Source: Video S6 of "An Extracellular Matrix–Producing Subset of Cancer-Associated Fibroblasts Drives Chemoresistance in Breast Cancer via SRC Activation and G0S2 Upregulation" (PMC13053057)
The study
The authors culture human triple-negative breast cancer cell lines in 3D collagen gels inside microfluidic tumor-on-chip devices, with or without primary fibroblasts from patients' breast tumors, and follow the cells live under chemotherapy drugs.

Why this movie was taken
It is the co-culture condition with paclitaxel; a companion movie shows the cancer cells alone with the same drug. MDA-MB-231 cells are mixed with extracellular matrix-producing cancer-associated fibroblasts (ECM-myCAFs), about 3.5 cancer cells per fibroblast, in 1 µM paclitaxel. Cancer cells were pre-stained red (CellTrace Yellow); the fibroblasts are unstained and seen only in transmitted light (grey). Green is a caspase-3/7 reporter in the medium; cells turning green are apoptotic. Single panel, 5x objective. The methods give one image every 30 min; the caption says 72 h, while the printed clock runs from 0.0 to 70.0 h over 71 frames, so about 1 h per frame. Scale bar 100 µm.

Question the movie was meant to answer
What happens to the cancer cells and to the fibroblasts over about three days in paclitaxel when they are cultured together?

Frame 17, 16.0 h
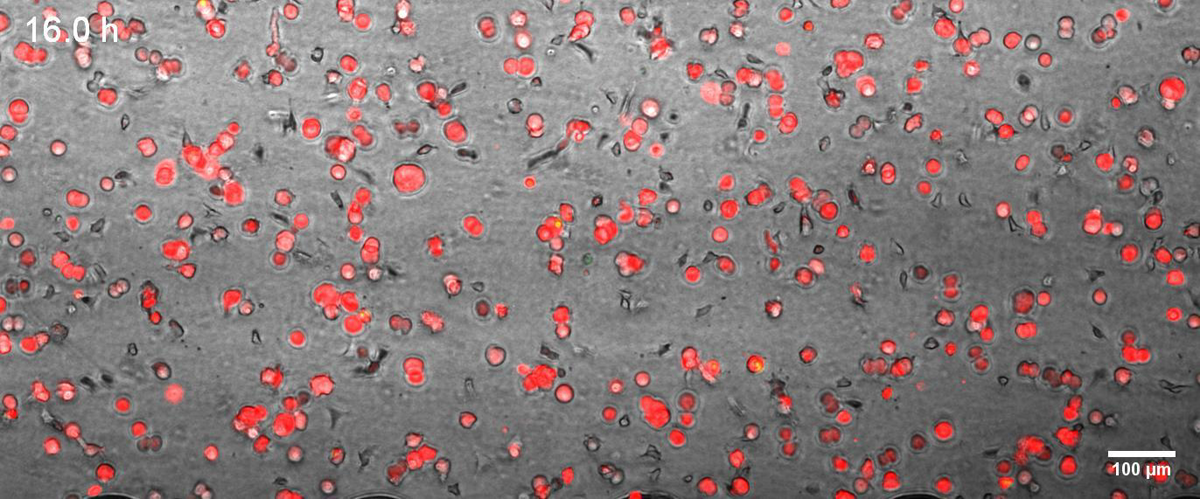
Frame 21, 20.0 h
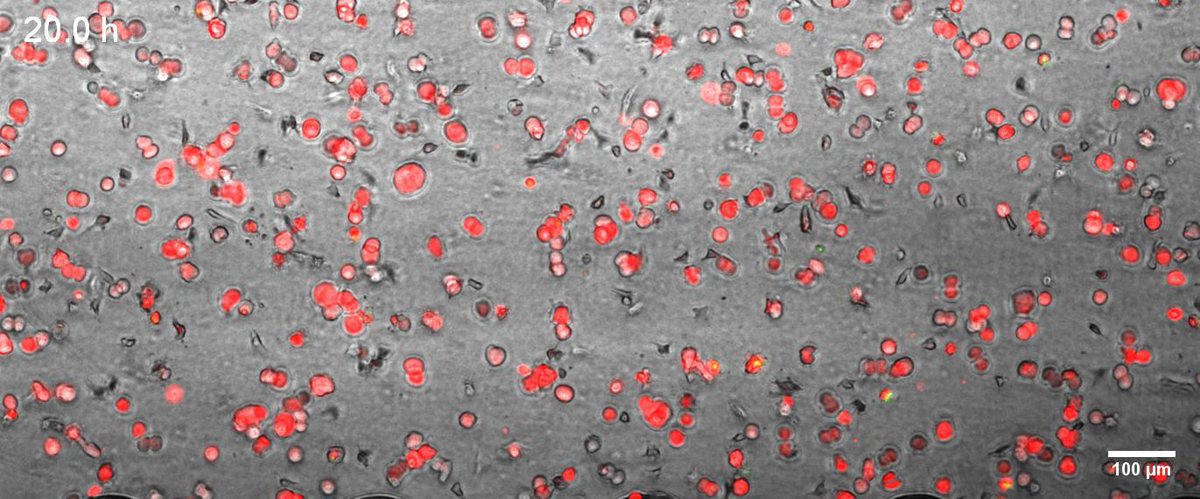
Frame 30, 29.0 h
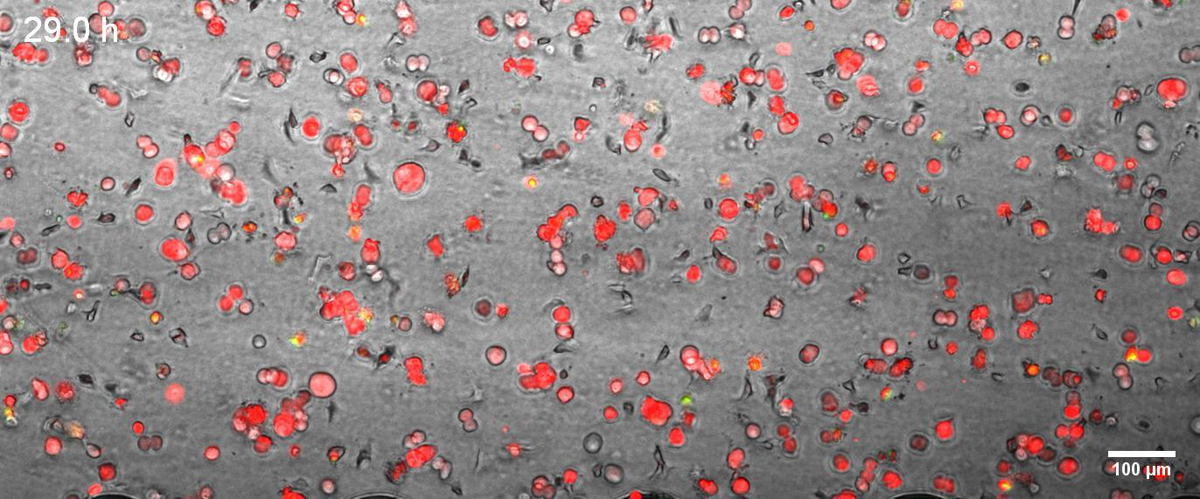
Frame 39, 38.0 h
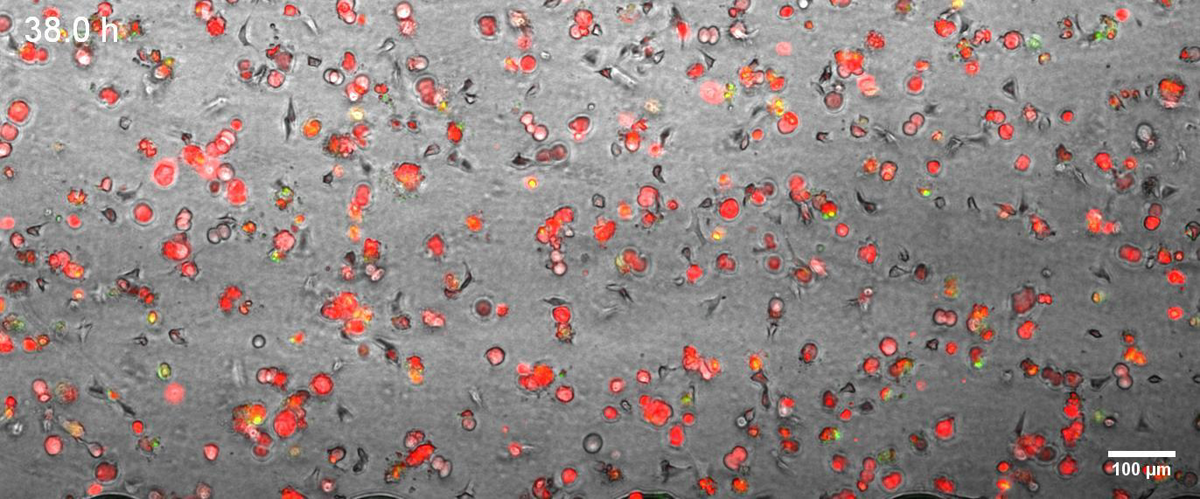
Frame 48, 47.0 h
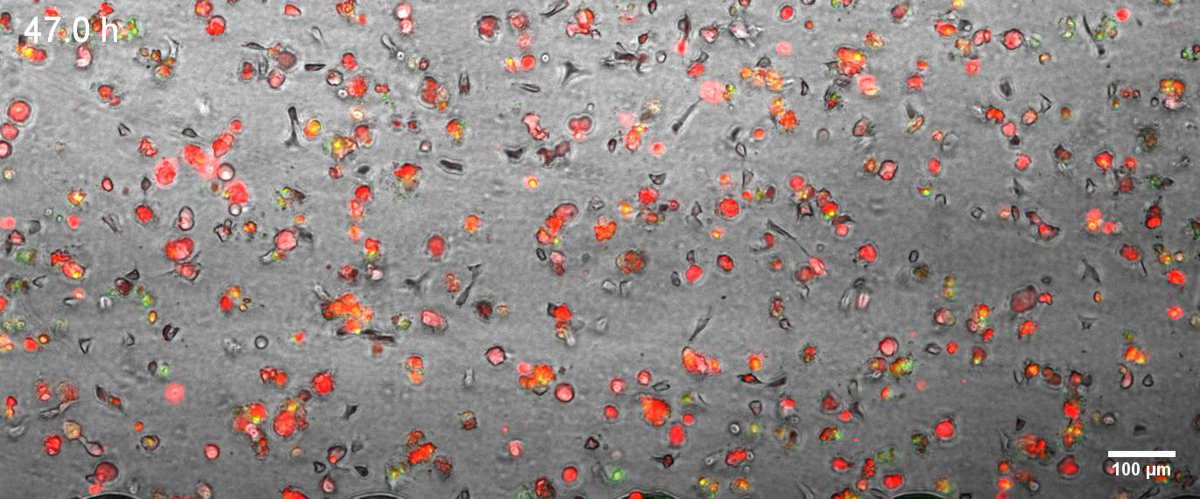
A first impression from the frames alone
A long-lived two-lobed state often precedes death, and the two lobes usually collapse together. Seen: one labelled cell is two-lobed by 18 h and both lobes are ragged by 32-34 h. Another is two-lobed from about 24 h and both lobes break down by 34 h. A pale dumbbell persists from about 24-26 h to 40 h and is ragged by 42-44 h. In a fourth pair one lobe shrinks by 54 h while the other remains round to about 60 h, so the rule is not absolute. Inference: either sister cells inherit the same damage after an abnormal division, or the lobes are one cytoplasm that failed to separate. A shared cytoplasm would explain joint collapse, and the exception would be a completed division. The notes treat two-lobed cells singly and do not describe this lobe-to-lobe coupling.

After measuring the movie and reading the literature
Two lobes of drugged cancer cells collapse near-together
In paclitaxel, some single breast cancer cells become smooth and two-lobed for hours; in 26 of 44 such cells the two lobes broke down within 2 hours of each other, against 3 of 16 pairs of touching cells, but in 18 of 44 they broke down at least 4 hours apart.

Paclitaxel disturbs cell division, so it matters whether a cell caught dividing dies as one unit or as two. The first reader saw labelled cells with two lobes and thought the lobes usually break down together.

The two-lobed state is real. All 24 objects scored in the co-culture movie, and all 20 scored in the cancer-cell-only paclitaxel movie, look like one object in the first hours. Several turn into a smooth dumbbell within one or two hours and hold it for many hours. The named cells are there, though one pair collapses at 22 h, earlier than described. The field does not drift.

For timing, I hid each partner, shuffled single lobes with touching control cells, and scored the first ragged frame at 2 h steps. Both lobes broke down within 2 h in 26 of 44 objects. Random re-pairing gave a mean gap of 6.6 h in each movie, against 3.5 and 2.9 h observed (p<0.001). Touching controls did so in 3 of 16, with a median gap of 8 h (p=0.0002). Fibroblasts are not required.

Against a strict rule, 18 of 44 were at least 4 h apart and 12 at least 6 h. The noisier automatic timing found only about a third within 2 h, though still closer than chance. A separate cell beside one pair collapsed within about 2 h of it, a warning against single cases. One ragged lobe became smooth and spread again, so raggedness is not always death.

The cause is untested: there is no DNA or membrane marker. My reading, at 0.55, is that most are daughters of an abnormal division that share a history. The pair correlations, 0.61 and 0.78, resemble the 0.64 published for sister death times in cisplatin (PMC6299096). Long gaps, and no consistent gain of red content by the surviving lobe, argue against one cytoplasm in those pairs. The 14 of 44 with the same collapse sample could still share cytoplasm.

The source paper plots population apoptosis and survival in paclitaxel (Figure 2H, I). Neither its text nor Figures S2 and 6 describe these shapes or pairs.

Limits: objects were picked by eye and alive at 28 h, one scorer, 10 of 28 controls unscorable, a few controls including two-lobed cells, and blur that could create ties. Drug-free movies were inspected, not counted, so paclitaxel specificity is open. A chromatin and membrane marker, or bleaching one lobe, would decide.

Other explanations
(1) One cell with a failed furrow, one cytoplasm, including mitotic arrest or slippage: 0.33 for the majority; it may well hold for a subset. FOR: 14/44 same-sample collapses, shallow waists in some, smooth rounded outline for many hours. AGAINST: 18/44 >=4 h apart; in the (233,299) pair one lobe turns green at 46 h and the other stays red; in five asynchronous pairs the surviving lobe's red content rose slightly in one and was flat or falling in four (dye is a weak continuity test).
(2) Two cells that came together: 0.02. AGAINST: single object at start in 44/44.
(3) Local common cause such as bystander death: 0.04. FOR: the third cell beside (233,299) dies within about 2 h of it, and 3/16 controls tie within 2 h. AGAINST: control median 8 h.
(4) Scoring artefact: 0.06. Blur across the mask could make false ties in overlapping lobes; one scorer; controls are often less overlapped than lobes; 10 of 28 controls unscorable; objects had to be alive at 28 h.

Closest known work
PMC6299096 (opened in part): HCT116 lineages in cisplatin, sister apoptosis times correlate, rho about 0.64 (93 pairs), and unrelated cells at similar distances do not share fate as much. Same: death-time coupling of like size with a proximity control. Differs: drug, cell line, culture, and known lineage.
PMC7893169 (opened in part): NCI-H460 in paclitaxel, death in mitosis versus after it; shows both daughters dying about 2 h after division with p31comet depletion plus Navitoclax. Differs: death timed by the first daughter only, no pair statistics.
Search results only, not opened: PMC6303304 (sister-cell correlations); PMC6274067 and PMC5711930 (mitotic slippage).
Left as new: the paired timing in persistently two-lobed MDA-MB-231 cells in 3D collagen with paclitaxel, 44 objects in two movies. I searched only five queries, so absence in print is not shown.

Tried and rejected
Automatic detection of two-lobed objects missed obvious pale ones and returned many touching pairs, so selection was by eye. Automatic collapse timing often locked onto lobe formation or moving remains, and by itself gives only 34-37% within 2 h. Red-content transfer gave no support for shared cytoplasm. Caspase green was not used as a clock because it appears hours after shape collapse. S6 controls reusing two-lobed cells were dropped in a stricter test, which kept the direction. One pair in S5 was unscorable and left out. Drug-free movies were looked at, not counted. Script failure: a check.

